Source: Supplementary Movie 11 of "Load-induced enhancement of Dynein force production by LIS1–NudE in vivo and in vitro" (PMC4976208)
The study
The authors use an optical trap on lipid droplets in living COS1 cells to study how microtubule motors (kinesin towards plus ends, dynein towards minus ends) work against an opposing force.

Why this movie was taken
It is one of several examples of a droplet held by a fixed, moderate-power trap. Imaging is differential interference contrast (DIC), greyscale, with no fluorescent marker; droplets show a bright side and a dark side. The trap is placed over a moving droplet and then un-shuttered; the trap itself is not visible, and the stage can be moved to position it. "Plus Ends" marks the side of microtubule plus ends, towards the cell periphery; minus ends lie towards the cell centre. The lower clock runs about 21 s over 319 frames (about 0.07 s per frame). Scale bar probably 1 µm.

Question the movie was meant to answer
How does a droplet behave over time when a trap opposes its movement, and in which direction does it move?

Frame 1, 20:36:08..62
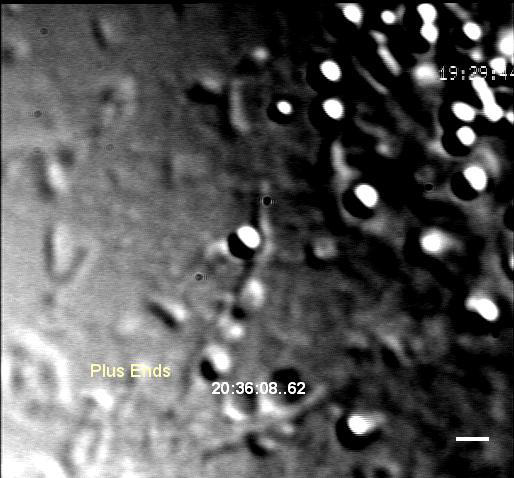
The cytoplasm of what is most likely a living COS1 cell is filled with lipid droplets: neutral-fat cores wrapped in a phospholipid monolayer and coat proteins. The oil refracts light more strongly than the cytosol, so DIC gives each droplet a sharp bright side and dark side without any label. Droplets are most crowded toward the thicker cell interior and sparse in the flat, smooth cytoplasm on the plus-end side. Many appear close to 1 µm across if the scale bar is 1 µm. The fainter rods and curved threads between them are probably mitochondria.

Other work shows that droplets carry both kinesin and dynein, which pull along microtubules toward the periphery and the cell centre respectively. Net travel depends on which motors are engaged, and droplets often pause or reverse. The same high refractive index lets a focused laser hold a droplet with a spring-like force that grows as motors pull it off-centre. The experiment asks whether the motors stall, let go, try again or switch direction under that load.

At this moment the droplets are well separated or in small clusters, some lying beside thread-like organelles. A single frame cannot show which are moving, which will be trapped, or whether the trap is on yet.

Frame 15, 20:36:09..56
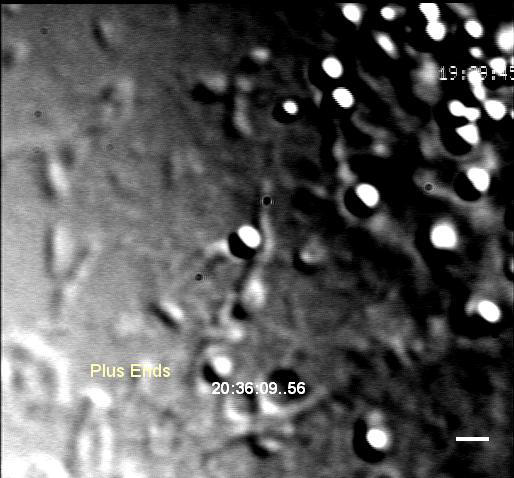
Several droplets are now travelling, some clearly toward the cell interior, probably pulled mainly by dynein. One of a pair nearer the crowded interior creeps at first, then jumps inward near the end while its partner barely moves. Such a change of pace could reflect motors engaging or a local obstacle giving way. The large droplet lowest in the field advances about 0.7 µm in 0.94 s if the bar is 1 µm, within the usual range for motor transport. It heads away from the labelled plus-end side, but skirts the droplet-rich interior instead of entering it, so dynein is less certain for this droplet.

Two other large droplets stay in place, so stage movement cannot explain these runs. A fainter organelle moves the opposite way, toward the plus-end side, which argues against a uniform cytoplasmic flow and is consistent with kinesin-driven transport, although its identity is unclear. Thread-like organelles, probably mitochondria, also bend and shift, so some droplets may be carried along by neighbours.

The stationary droplets could be tethered, unengaged or trapped; nothing yet shows which one the trap holds.

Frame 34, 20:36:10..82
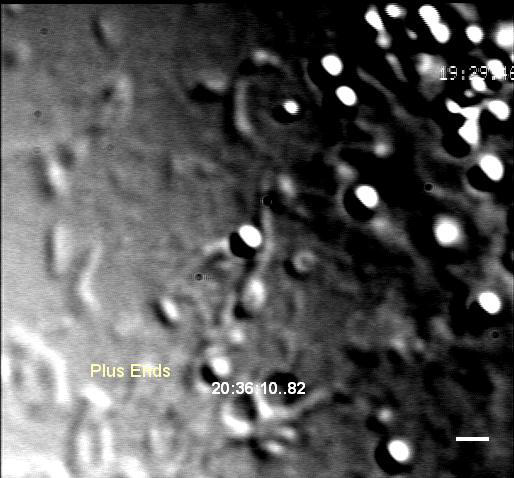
Motors probably continue to carry the lowest large droplet. It covers about 0.75 µm in 1.26 s if the bar is 1 µm, close to its earlier pace and along nearly the same line, away from the plus-end side but still along the edge of the crowded interior. It draws away from a small neighbouring droplet that had been almost touching it. The widening gap suggests that any contact between them was weak, and that the large droplet is pulled on its own rather than carried in a shared flow. It shows no stall or snap-back, so nothing suggests the trap is restraining it yet.

Nearer the crowded interior, another large droplet moves about 0.5 µm inward, as dynein would pull it, and slows toward the end, perhaps because it meets neighbouring organelles or because fewer motors are pulling. The two reference droplets barely shift. A faint ring-like organelle travels 0.3-0.4 µm toward the plus-end side, so traffic remains bidirectional. Thread-like organelles, probably mitochondria, keep bending, possibly under motor pulls or pushes from neighbours.

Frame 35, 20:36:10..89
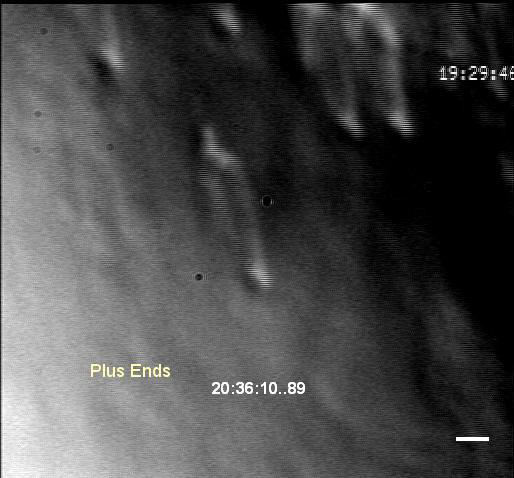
The cell is almost certainly being moved bodily by the stage, so this frame says nothing about a burst of motor activity. Several droplets smear into parallel, similarly kinked streaks, the longest about 5 µm if the bar is 1 µm. Known kinesin and dynein speeds, roughly 1-2 µm/s, would carry a droplet only about 0.1 µm in these 0.07 s. Independently driven droplets would not share one path, and specks fixed in the imaging system stay put while the droplets streak.

The operator is probably bringing a chosen droplet to the trap. That fits the earlier impression that the moving droplets were not yet restrained, though it does not prove the trap was off. Motors may well still be pulling, but the smear hides their steps, and individual droplets cannot be matched with confidence while it lasts.

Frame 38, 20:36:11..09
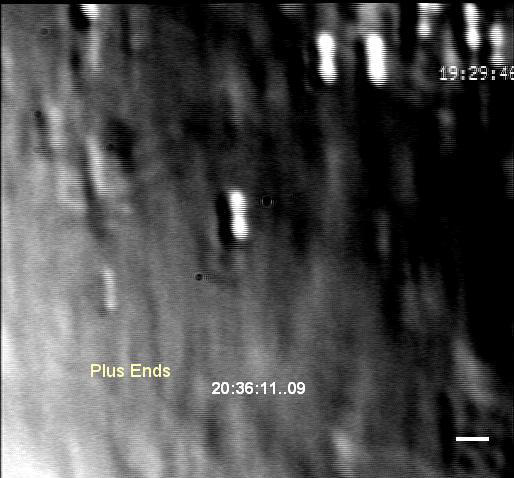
The cell is still being moved as a whole, and the droplets ride with it. Over 0.2 s the lone large droplet and the pair nearer the interior draw matching streaks, and their spacing hardly changes. The cytoplasm and cytoskeleton therefore probably carry them as one body, with any motor step (about 0.1 µm per frame) lost in the smear.

The lone droplet's streak spans nearly the same 6-7 µm (if the bar is 1 µm) in two successive frames, then shortens to about 1.4 µm within that range. That suggests the stage swings back and forth as it settles at its new position. The lone droplet lies about as far from one of the pair, and in nearly the same direction, as the lowest moving droplet lay from a large interior droplet before the shift. It is probably that same droplet, now carried some 8-9 µm.

None lags behind, as a firmly trapped droplet might, so nothing yet shows the trap holding one. The remaining doubled outlines are motion smear, not droplets splitting or fusing.

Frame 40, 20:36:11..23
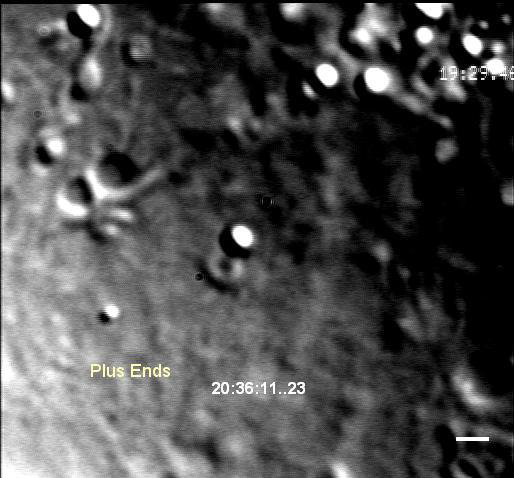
The cell has nearly come to rest, and its organelles are sharp again with their arrangement intact. From one frame to the next, the lone large droplet, the small plus-end-side droplet and the pair nearer the interior still shift together by roughly 0.3-0.35 µm in about 0.07 s (if the bar is 1 µm). That is several times faster than usual motor speeds and shared by all of them, so it is probably the last of the stage movement.

The kept arrangement identifies the lone droplet: it is the lowest droplet that was travelling before the shift, now brought to a new place with its neighbours. Relative to them it has gained another 0.2-0.3 µm along its old path since 10.82 s, so its motors kept pulling while the stage moved. A faint, curved organelle sits against it, and a thread-like one, probably a mitochondrion, runs inward beside the pair; either could hinder or drag a droplet.

Two round bodies on the plus-end side, which lay beside the same droplet before the shift, show reversed shading. That suggests contents less refractive than cytosol. They are probably fluid-filled endosomes or vacuoles, not oil droplets, and a laser trap would tend to repel such bodies.

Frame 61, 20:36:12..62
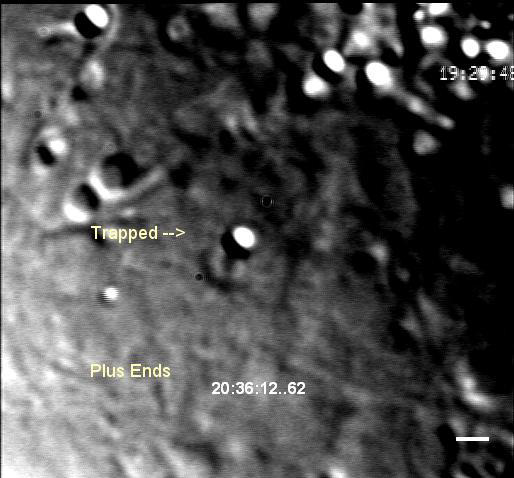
The trap now appears to hold the large lone droplet, labelled "Trapped", and its motors are making no visible headway. It stays within about 0.05 µm for 1.4 s (if the bar is 1 µm), although the same droplet was travelling at 0.6-0.7 µm/s until the stage moved. So abrupt an arrest, at the moment it was brought to the trap, is best explained by the trap opposing its motors.

Transport continues elsewhere, so the cell's motors are still working. A small droplet on the plus-end side runs about 0.5 µm obliquely away from the periphery, mostly within 0.7 s, then pauses. One of the interior pair creeps about 0.5 µm away from its nearly still partner. A faint round organelle jumps about 0.6 µm toward the plus-end side, then stops.

The held droplet's motors could be stalled or could have let go; since it was moving just before, motors that were never engaged are unlikely, though a free droplet can also pause. The curved organelle against it changes shape, so contact may also hinder it. Without an excursion or snap-back, neither pulling direction nor force can be inferred.

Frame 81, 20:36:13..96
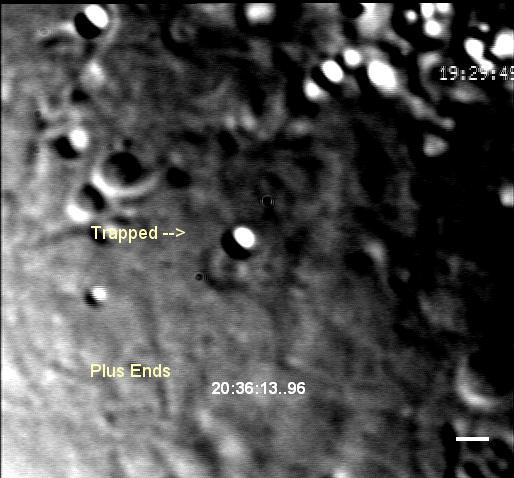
The trapped droplet's motors still make no visible headway: it has now stayed within about 0.05 µm for roughly 2.7 s (if the bar is 1 µm), with no outward run or snap-back. This fits a prolonged stall, but also motors that are detached or inactive; in a stiff trap, real pulls could be too small to resolve here.

Untrapped droplets keep moving both ways. One beyond the paired vacuole-like bodies moves 0.6-0.7 µm inward, mostly in the first 0.7 s, then slows beside them, probably dynein-driven and perhaps obstructed there. The small plus-end-side droplet fades and sharpens, suggesting a change in depth, then shifts about 0.3 µm sideways and slightly outward.

In the interior, another droplet travels about 0.5 µm toward the plus-end side and settles between two large ones. Only afterwards does one of these move about 0.3 µm the same way, perhaps pushed by the newcomer or pulled by its own kinesin.

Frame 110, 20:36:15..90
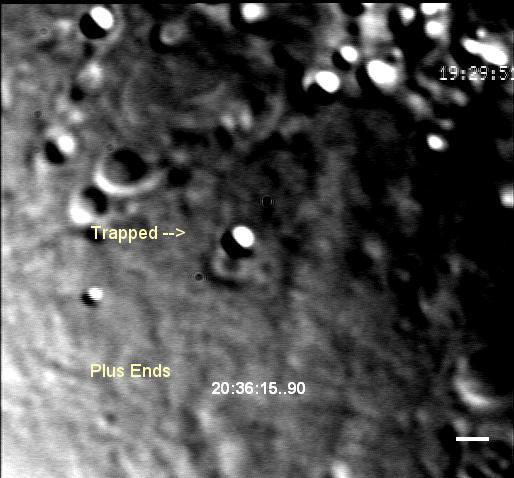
The motors on the trapped droplet still make no visible headway: it has stayed within about 0.05 µm for some 4.7 s (if the bar is 1 µm). The curved organelle against it keeps changing shape and curls closer without dragging it. With no excursion or snap-back, a stall still cannot be told from detached or inactive motors.

The droplet that earlier ran inward and slowed beside the vacuole-like bodies now reverses. It waits about 1 s, then moves roughly 0.4 µm back toward the plus-end side. An untrapped droplet can therefore change direction here, probably as kinesin takes over from dynein, though recoil from a crowded spot is possible.

In the interior, what appears to be the displaced large droplet creeps another 0.3 µm or so outward, away from the newcomer. The widening gap weakens my suggestion that the newcomer pushes it and favours its own motors or a pull from elsewhere. It ends partly overlapping a small neighbour, probably at a different depth; this is not evidence of fusion.

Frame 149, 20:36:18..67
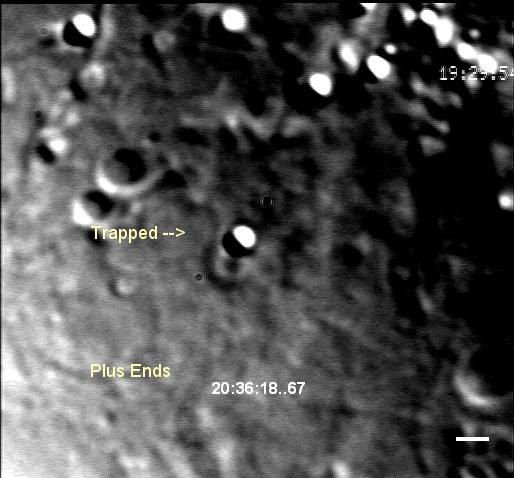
The trapped droplet's motors still make no visible headway: it stays within about 0.05 µm, now for roughly 7.5 s (if the bar is 1 µm). Neighbouring droplets switch from pausing to moving in that time, so transport has not failed generally, but the hold alone still cannot separate a stall from motors that have let go.

The small plus-end-side droplet waits nearly 2 s, then moves about 0.7 µm inward in roughly 1 s, consistent with dynein. It fades as it goes, probably changing depth. During the same second, two large droplets farthest from the trapped one each move roughly 0.7-0.8 µm in a partly outward direction. One covers 0.5 µm of that in under 0.3 s, about 2 µm/s, which is fast for so large a cargo. Kinesin pulling on each could explain this, but the shared timing and the sudden jump also suit a common pull or recoil of the surrounding network; the opposite inward run argues against uniform flow.

The droplet that reversed beside the vacuole-like bodies gains another 0.2-0.3 µm outward, favouring sustained kinesin pull over brief recoil. An interior droplet blurs away, probably leaving focus rather than dissolving.

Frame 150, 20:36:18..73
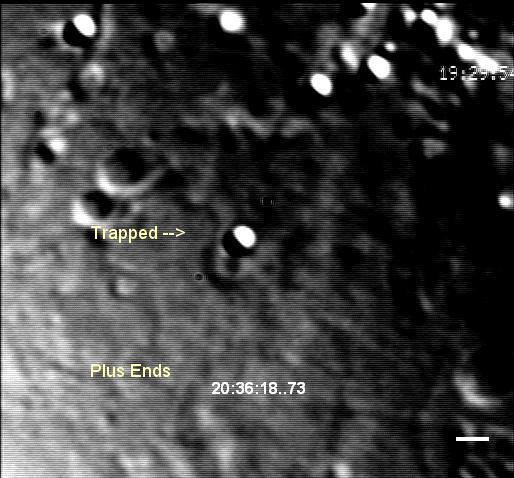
The trapped droplet's motors still produce no visible displacement: over these 0.06 s it keeps its place within about 0.05 µm (if the bar is 1 µm), with the curved organelle still against it. At typical speeds of 1-2 µm/s, an unopposed motor would move it only about 0.1 µm in this time, so this single step adds little to deciding between a stall and unengaged motors.

The large droplets and vacuole-like bodies also keep their arrangement, with shifts of no more than about 0.1 µm that cannot be assigned to motors. The faint interior organelles, including thread-like ones that are probably mitochondria, look dimmer and thinner. That change is field-wide and comes with a fine line pattern, so it is almost certainly a video change rather than organelles dissolving or leaving focus together.

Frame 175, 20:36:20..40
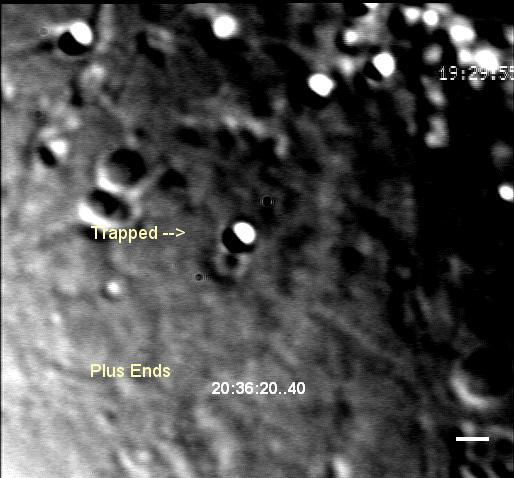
The trapped droplet's motors make their first visible pull against the trap, probably dynein: it moves 0.12-0.13 µm away from the plus-end side (if the bar is 1 µm). It starts near 19.8 s, takes about 0.4 s, and then hangs at that displacement to the end of the interval. The step is small but about ten times the droplet's jitter during the hold, so it is real, and specks fixed in the imaging system and the nearest vacuole-like body do not share it. A pull that halts and holds is what motors balanced by a spring-like trap would produce. The organelle beneath, already ring-like before the pull, shifts about 0.1 µm the same way, so it may be dragged along or may help push. There is no snap-back to show motors letting go.

Untrapped droplets remain bidirectional. The small plus-end-side droplet returns to sharp focus and shifts about 0.3 µm in a partly outward direction, supporting a depth change in its earlier fading. Two large droplets farther away also move roughly 0.25-0.35 µm partly outward. In the interior, thread-like organelles, probably mitochondria, bend and gather into a compact shape, perhaps pulled by motors or partly leaving focus.

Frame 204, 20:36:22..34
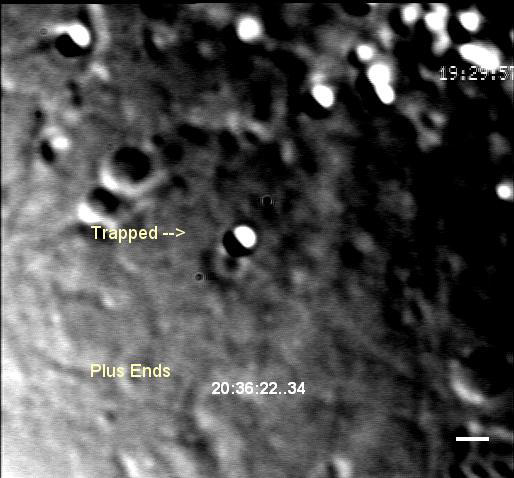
The trapped droplet's motors fail twice against the trap, each time ending in a snap-back. The first pull, held 0.13 µm or so from rest for about a second (if the bar is 1 µm), collapses near 20.9 s: the droplet drops back about 0.1 µm in 0.13 s. It rests about 0.5 s and pulls the same way again, reaching roughly 0.16 µm from rest in 0.4 s, then falls back some 0.14 µm in 0.13 s near 21.9 s and returns to its starting place. These returns, about 0.7 and 1.1 µm/s, are faster than the pulls and smear the droplet within a single frame, as expected if motors detach and the trap recovers it. In related work on COS1 droplets, failed escape attempts likewise end in a fast fall to the trap centre (PMC6335402). The repeated direction, away from the plus-end side, favours dynein. The second pull goes slightly further but lasts less long, so two attempts show no clear gain. The ring-like organelle follows each pull and relaxes with each return, by a smaller amount, so it is probably coupled to the droplet.

Free droplets make larger runs. One large interior droplet starts slowly, then jumps about 0.4 µm, for roughly 0.7 µm in a partly inward direction, consistent with dynein. Another moves up to about 0.8 µm partly outward, perhaps by kinesin. A second droplet appears beside it as a distinct lobe, more like overlapping droplets separating than fusion or division. The small plus-end-side droplet fades again, probably leaving focus.

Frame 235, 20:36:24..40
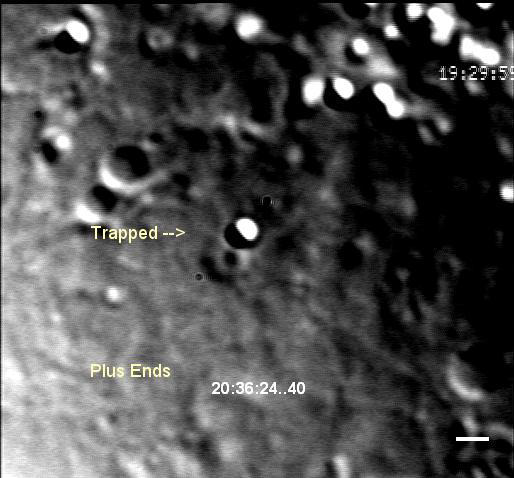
The trapped droplet's motors, probably dynein, make a third pull toward the cell interior, and this one passes the point where the first two failed. After holding still for about 0.7 s, the droplet creeps out from about 23 s, hangs about 0.15 µm from rest for some 0.6 s (if the bar is 1 µm), then moves on to about 0.25 µm by the end. The pause falls close to the peaks of the earlier pulls, as if the motors met the same load but held on. There is no snap-back. Nearby vacuole-like bodies shift less than 0.1 µm the same way, so bulk drift could explain only part of this. The ring-like organelle follows more slowly and the gap widens, so it is not pushing the droplet. The pull points well over 90° away from the path the droplet followed before trapping, so it may now be on another microtubule or worked by a different motor set.

In the interior, a large droplet moves 0.6-0.7 µm inward, leaving its companion behind; the widening gap supports two overlapping droplets separating, with independent pulls. Two touching droplets instead travel about 0.5 µm together, sideways to the plus-minus axis, perhaps along an oblique microtubule or with a shared organelle. The small plus-end-side droplet returns to focus, confirming that it had changed depth rather than disappeared.

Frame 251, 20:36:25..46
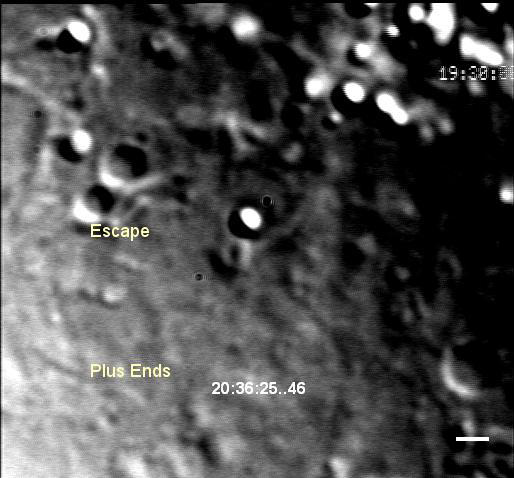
The trapped droplet's motors are now winning: the third pull keeps moving it toward the cell interior and it is labelled "Escape" partway through, as expected if dynein outpulls the trap. It gains about 0.35 µm in 1.06 s (if the bar is 1 µm), bringing the total since this pull began to roughly 0.6 µm. The pace is fairly steady and slow, with no snap-back, so the motors probably stay engaged under load. It does not leap at the moment of the label, so trap or cytoplasmic resistance may persist. The ring-like organelle lags behind, further weakening the pushing idea, and the nearest vacuole-like bodies shift only about 0.1 µm, arguing against bulk drift.

A droplet beside those bodies runs about 0.6 µm partly inward. In the interior, a small droplet slips out between two separating large ones and covers at least 0.6 µm in about 0.33 s, near the upper end of motor speeds and oblique to the plus-minus axis, so its motor is uncertain.

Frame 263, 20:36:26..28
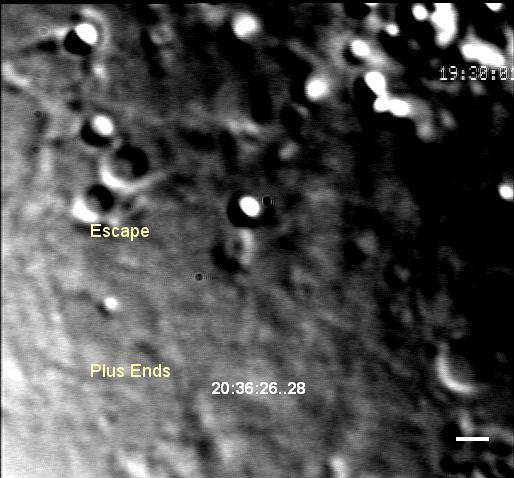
The escaping droplet's motors, probably dynein, keep carrying it toward the cell interior: it gains another 0.35 µm in 0.82 s (if the bar is 1 µm), about 0.9 µm in all. Its pace rises slightly, from roughly 0.33 to 0.43 µm/s, with no snap-back. It has now moved more than its own radius, where a trap's pull usually weakens, so cytoplasmic drag or few engaged motors may also limit it. The ring-like organelle trails further behind, so it is not pushing.

By comparison, the free droplet beside the vacuole-like bodies runs about 0.8 µm at close to 1 µm/s, also partly inward, while those bodies stay put; bulk flow is therefore unlikely.

In the interior, a large droplet moves about 0.7 µm up against the touching pair, which then pivots. Distinct lobes remain, suggesting contact or overlap rather than fusion. The small droplet that slipped out there fades, probably leaving focus, while the plus-end-side one sharpens again.

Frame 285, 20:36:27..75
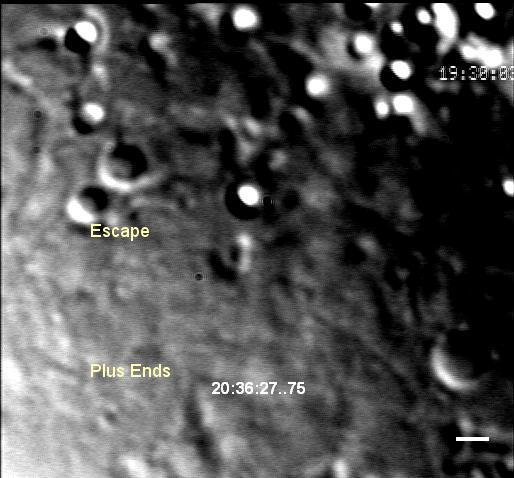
The escaping droplet's motors, still most likely dynein, now advance it in fits and starts. It runs inward about 0.27 µm in the first 0.4-0.5 s (if the bar is 1 µm), pauses, adds about 0.2 µm obliquely inward near 27.3 s, then slips back about 0.15 µm within some 0.3 s toward the plus-end side before the interval ends. The vacuole-like bodies do not share the slip. It is still about 1.3 µm from where it was held. So far out the trap probably no longer holds it effectively, but the slip suggests that some motors briefly let go while a tether, an obstacle, kinesin or residual trap force pulled back. The ring-like organelle falls further behind and changes shape.

Free droplets keep their own rhythms. The one beside the vacuole-like bodies barely moves for about 0.7 s, then makes most of a 0.5 µm shift away from them late in the interval, sideways to the plus-minus axis. In the interior, the large droplet that pressed against the pair pulls away steadily by about 0.9 µm, confirming contact or overlap without fusion. The small plus-end-side droplet stays sharp for about 1 s, then vanishes within a few tenths of a second, again probably leaving focus.

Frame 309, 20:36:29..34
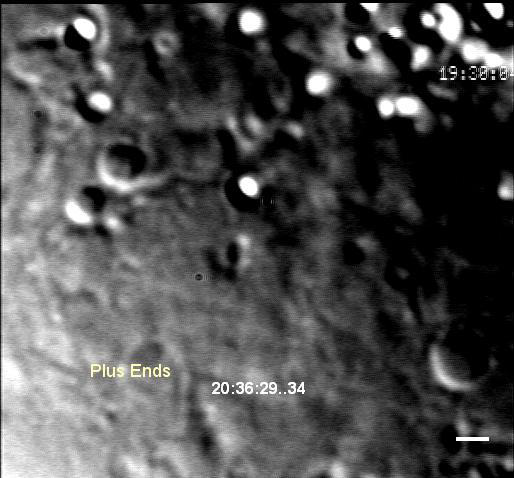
The escaping droplet slips backward again, further than before, then its motors, probably dynein, resume the inward pull. It first gains about 0.2 µm (if the bar is 1 µm) and pauses. Near 28.5 s it jumps about 0.3 µm obliquely toward the plus-end side, nearly all of it within 0.27 s. It then runs inward again at about 0.7 µm/s, for a net gain of roughly 0.25 µm. The nearest vacuole-like bodies do not share the slip, so it is not stage movement. Some motors may have let go under residual trap force or tether recoil and then re-engaged; a switch between microtubules could also explain the sideways component. The ring-like organelle stays behind and changes shape.

Free droplets also move inward. The one above the vacuole-like bodies gains about 0.4 µm, slowing later; the large interior droplet runs about 0.7 µm into the crowded region, where its outline elongates, probably through overlap rather than fusion.

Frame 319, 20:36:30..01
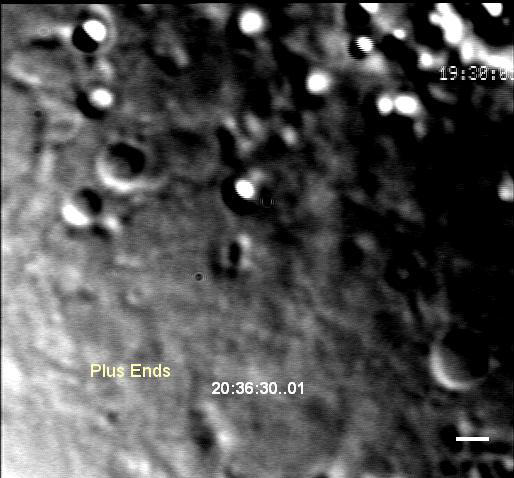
The escaping droplet has stopped advancing: its inward run gives way to a pause of 0.1-0.2 s and then a slow creep of 0.1-0.15 µm back toward the plus-end side (if the bar is 1 µm). This is slower and smaller than its last slip, so dynein has probably lost some pull rather than let go abruptly. Kinesin, residual trap force or recoil of its surroundings could contribute. A small faint organelle nearby shifts about 0.2 µm the same way, and the lower vacuole-like body about 0.1 µm, so a local cytoplasmic pull is plausible. A faint lobe emerges beside the droplet, probably an organelle it overlapped, since a brief field-wide focus change also alters outlines.

Dynein-type transport continues nearby: the droplet farthest toward the upper plus-end side moves inward about 0.3 µm at a steady 0.4 µm/s. The escaping droplet still keeps most of its net gain toward the minus ends, about 1.5 µm from where it was held.

